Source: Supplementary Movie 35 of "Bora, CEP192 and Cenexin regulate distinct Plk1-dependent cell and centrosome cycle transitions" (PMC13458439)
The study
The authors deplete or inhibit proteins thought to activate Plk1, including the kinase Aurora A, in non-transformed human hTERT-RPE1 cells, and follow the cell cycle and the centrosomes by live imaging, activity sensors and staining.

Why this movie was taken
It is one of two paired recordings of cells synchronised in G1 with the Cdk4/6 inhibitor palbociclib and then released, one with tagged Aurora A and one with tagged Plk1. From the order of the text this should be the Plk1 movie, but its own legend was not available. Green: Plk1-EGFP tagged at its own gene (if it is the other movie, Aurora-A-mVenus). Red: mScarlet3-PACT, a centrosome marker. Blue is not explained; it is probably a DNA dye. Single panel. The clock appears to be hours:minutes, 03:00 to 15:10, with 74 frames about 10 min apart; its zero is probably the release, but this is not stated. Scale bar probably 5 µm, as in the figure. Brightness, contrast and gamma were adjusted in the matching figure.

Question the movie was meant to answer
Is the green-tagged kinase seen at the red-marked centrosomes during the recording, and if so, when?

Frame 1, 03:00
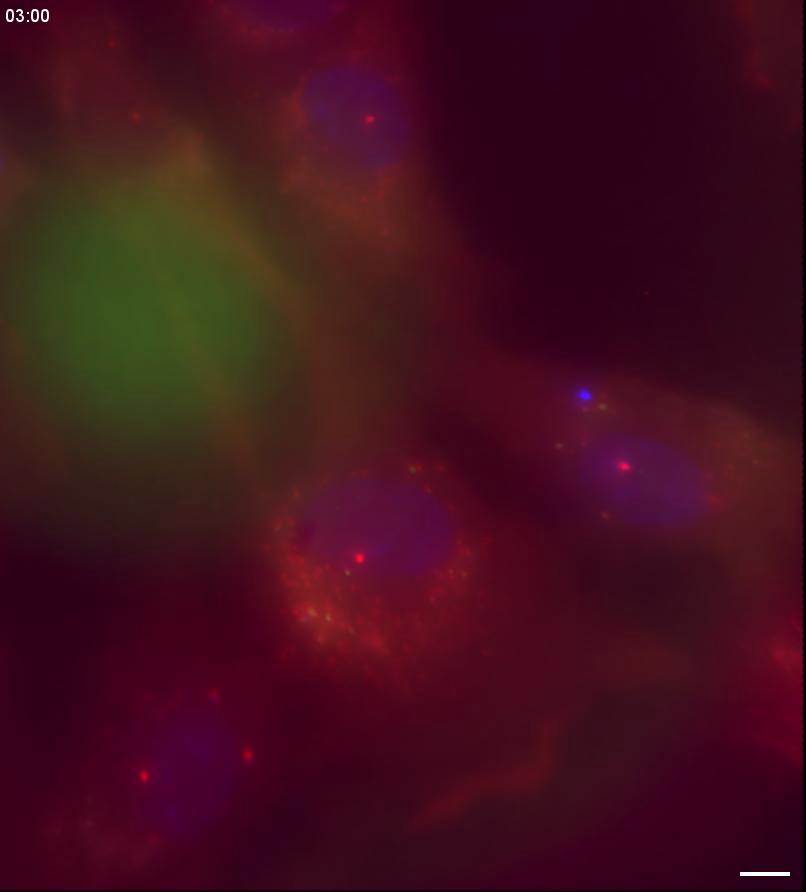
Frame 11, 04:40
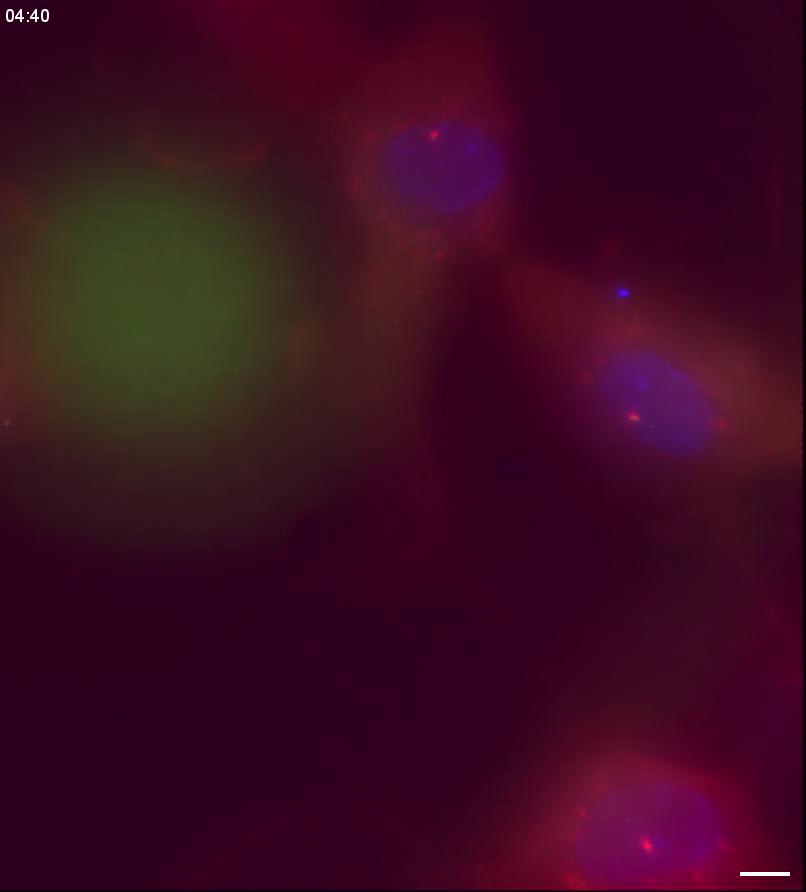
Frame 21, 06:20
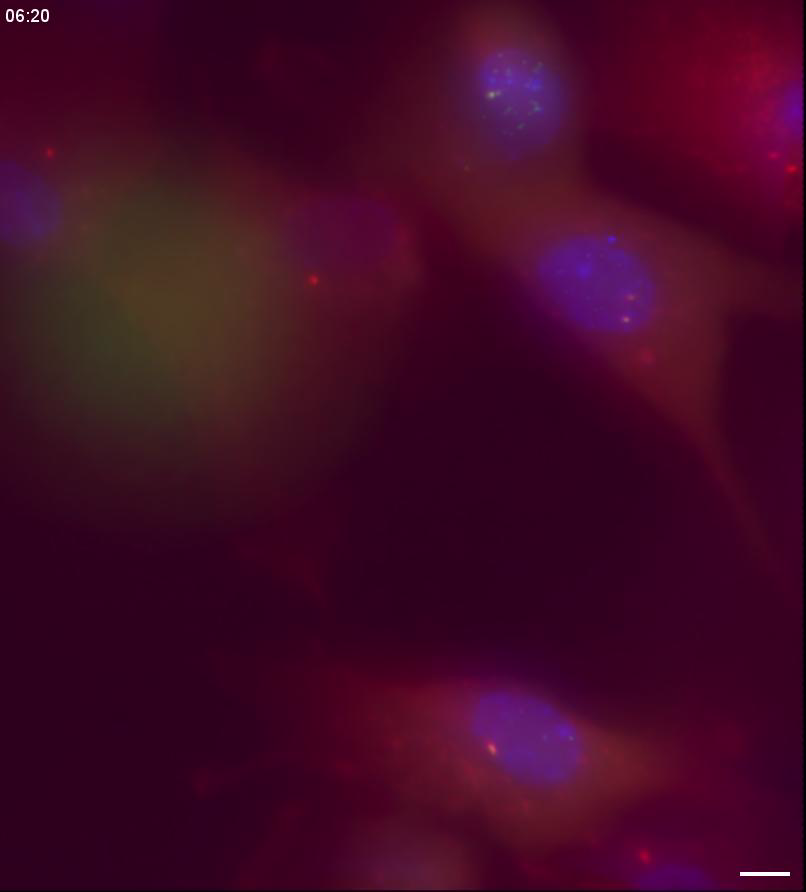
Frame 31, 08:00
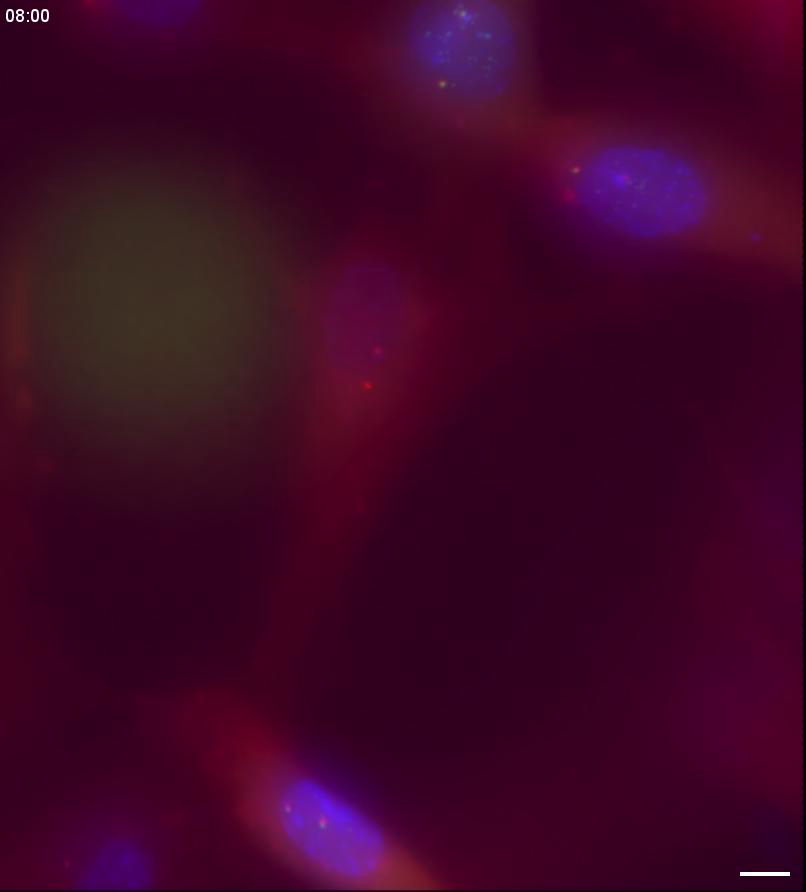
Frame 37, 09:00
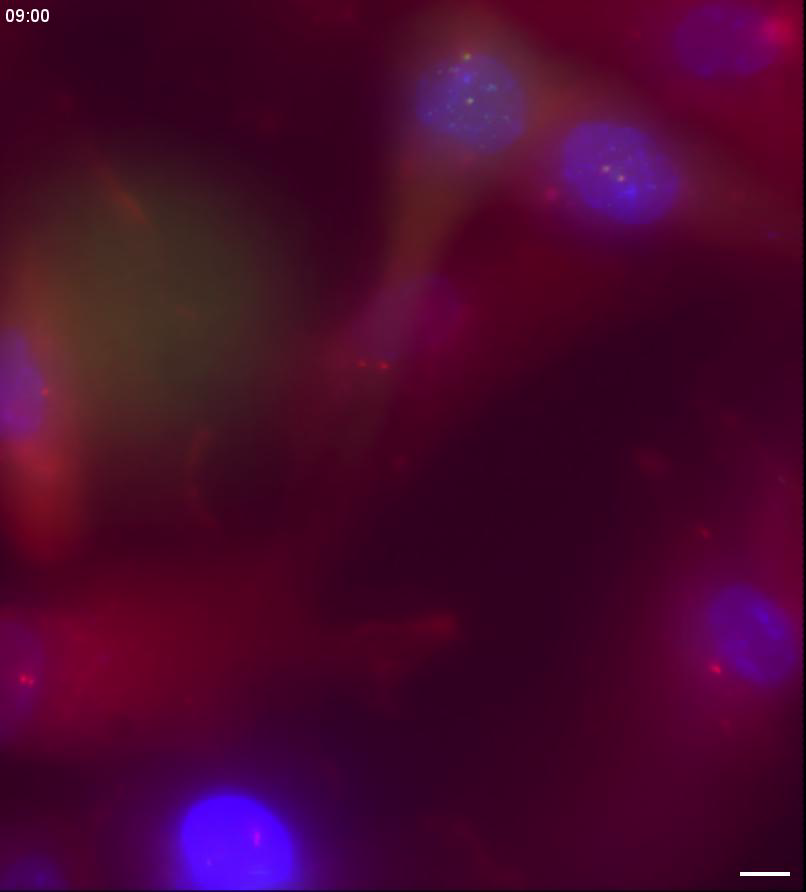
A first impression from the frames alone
Centrosomal kinase appears about two hours or more before the nuclear dots in the same cell. Frames: the PACT focus starts without clear kinase, becomes weakly positive by about 04:20-04:50, and strengthens while the nucleus shows at most a few faint dots until about 06:20; scattered nuclear dots are clear by 07:10-08:00. Known: other work places Plk1 at centrosomes in S phase and at kinetochores in G2. Inference: one living cell passes through two separate docking steps, so centrosomes acquire the kinase well before any spindle is needed. The gradual rise suggests progressive docking or rising protein level rather than a switch at mitotic entry. This rests on one cell with changing focus.

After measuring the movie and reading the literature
Plk1 seen at centrosome before nuclear dots
In one living human cell, and weakly in a second, the kinase Plk1 became visible at the centrosome one to two hours before Plk1 dots became visible in the nucleus, an order earlier studies already describe, though changing focus makes the delay uncertain.

What cannot be tested comes first. This is a single-plane, display-adjusted movie with no centromere or replication marker, so it cannot say what the nuclear dots are, which phase the cell is in, or why they come late. One check went against a clean delay: the nucleus becomes sharper and the centrosome narrower at about 06:00-06:20, just when dots become countable.

What is seen is real. In the named cell, Plk1 at the red-marked centrosome is indistinguishable from colour bleed at 03:00-03:20, marginal until 04:10, clear from 04:20 and near plateau by 05:00. Red-only centrosomes nearby lacked that rise early on. Nuclear dots become countable at 06:10-06:30 and plentiful at 07:30-08:00, with blank cytoplasm. The visible lag is about two hours. A few isolated specks occur earlier. Synthetic dots of amplitude 8 were recovered 95-100% of the time in every frame, so equally bright in-focus dots would not have been missed; dimmer or out-of-plane ones could have been.

A second cell shows the same order, centrosome at 05:20 and a few dots at 06:30, but it never develops a full pattern and later may be dying. A third cell enters with dots already present. The count is therefore one clear and one weak case of two. "Two hours or more" is a description of one cell.

The reader's two docking steps are only partly supported. Nuclear Plk1, relative to cytoplasm, rises along with the main increase in dots, so supply may explain the dots as well as licensing does. I withdraw the earlier argument against a supply explanation. Dots continue increasing from 06:40 to 07:50 at roughly stable sharpness, so focus alone is unlikely to create the whole sequence.

The paper reports the centrosomal half: Fig. 5P gives the same progression and Fig. 5Q times 101 cells. Fig. 2 and Movie 1 show dots beside centrosomes in G2 cells; I found no timing of them in the passages read. Supplementary Fig. S5C-F was not available. The nearest paper, PMC2263035, places Plk1 at centrosomes in late S and centromeres in early G2; PMC4462105 says the same sequence with late G2.

What remains new is a rough live lag of one to two hours in two cells, confounded by focus. The one loose end is that dots form near the population's S-phase entry time, but an early-cycling cell explains that just as well. Known biology, low interest.

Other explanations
1) Focus: dots present earlier but out of plane. For: sharper nucleus and narrower red focus from about 06:00-06:20. Against: dots keep increasing from 06:40 to 07:50 at roughly stable sharpness (0.052-0.062), and 03:00-03:50 was fairly sharp with no dot pattern. About 30% that it accounts for much of the lag.
2) Detection limit or supply: dim dots rise with nuclear Plk1. For: dots are 3-10 grey levels against 25-35 for the centrosome; nuclear enrichment rises too. Against: amplitude-8 injected dots always recovered; centrosome plateaued first, though it could have saturated. About 35%, and it can coexist with the best explanation.
3) Red-to-green chroma bleed: explains 03:00-03:20 and perhaps 03:30-04:10 only; later red falls as green rises (G/R 0.03 to about 0.8). Under 5% for the main rise.
4) Dots are replication, repair or other nuclear bodies: not excluded, about 20%.

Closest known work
PMC2263035 (opened at passages), nearest: Plk1 at centrosomes as early as late S and at centromeres in early G2; same order, with fixed HeLa staining. PMC4462105 (opened at passages): first centrosome in S phase, then kinetochores in late G2; its discussion places kinetochore localization at the S/G2 transition. PMC7812317 (opened at passages): PLK1 activation as PCNA foci drop at S/G2, activity rather than localisation. PMC6039720 (word search only, no match). Left as new: only a rough 1-2 h visible lag in two live cells with endogenous tag, confounded by focus.

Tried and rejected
Peak green at the PACT pixel: rejected for chroma ring artefacts, replaced by ring-subtracted integral with red-only controls. My earlier argument that nuclear green did not rise as dots grew: withdrawn, because nucleus-minus-cytoplasm green does rise; background is clipped to zero by the display, so absolute levels are unsafe. Aurora A movie as negative control: ends too early. FRAP movie as repeat: too short. DNA-dye intensity as S-phase clock: climbs steadily, probably dye uptake too. Top dot-bearing cell as a third case: enters with dots already present.

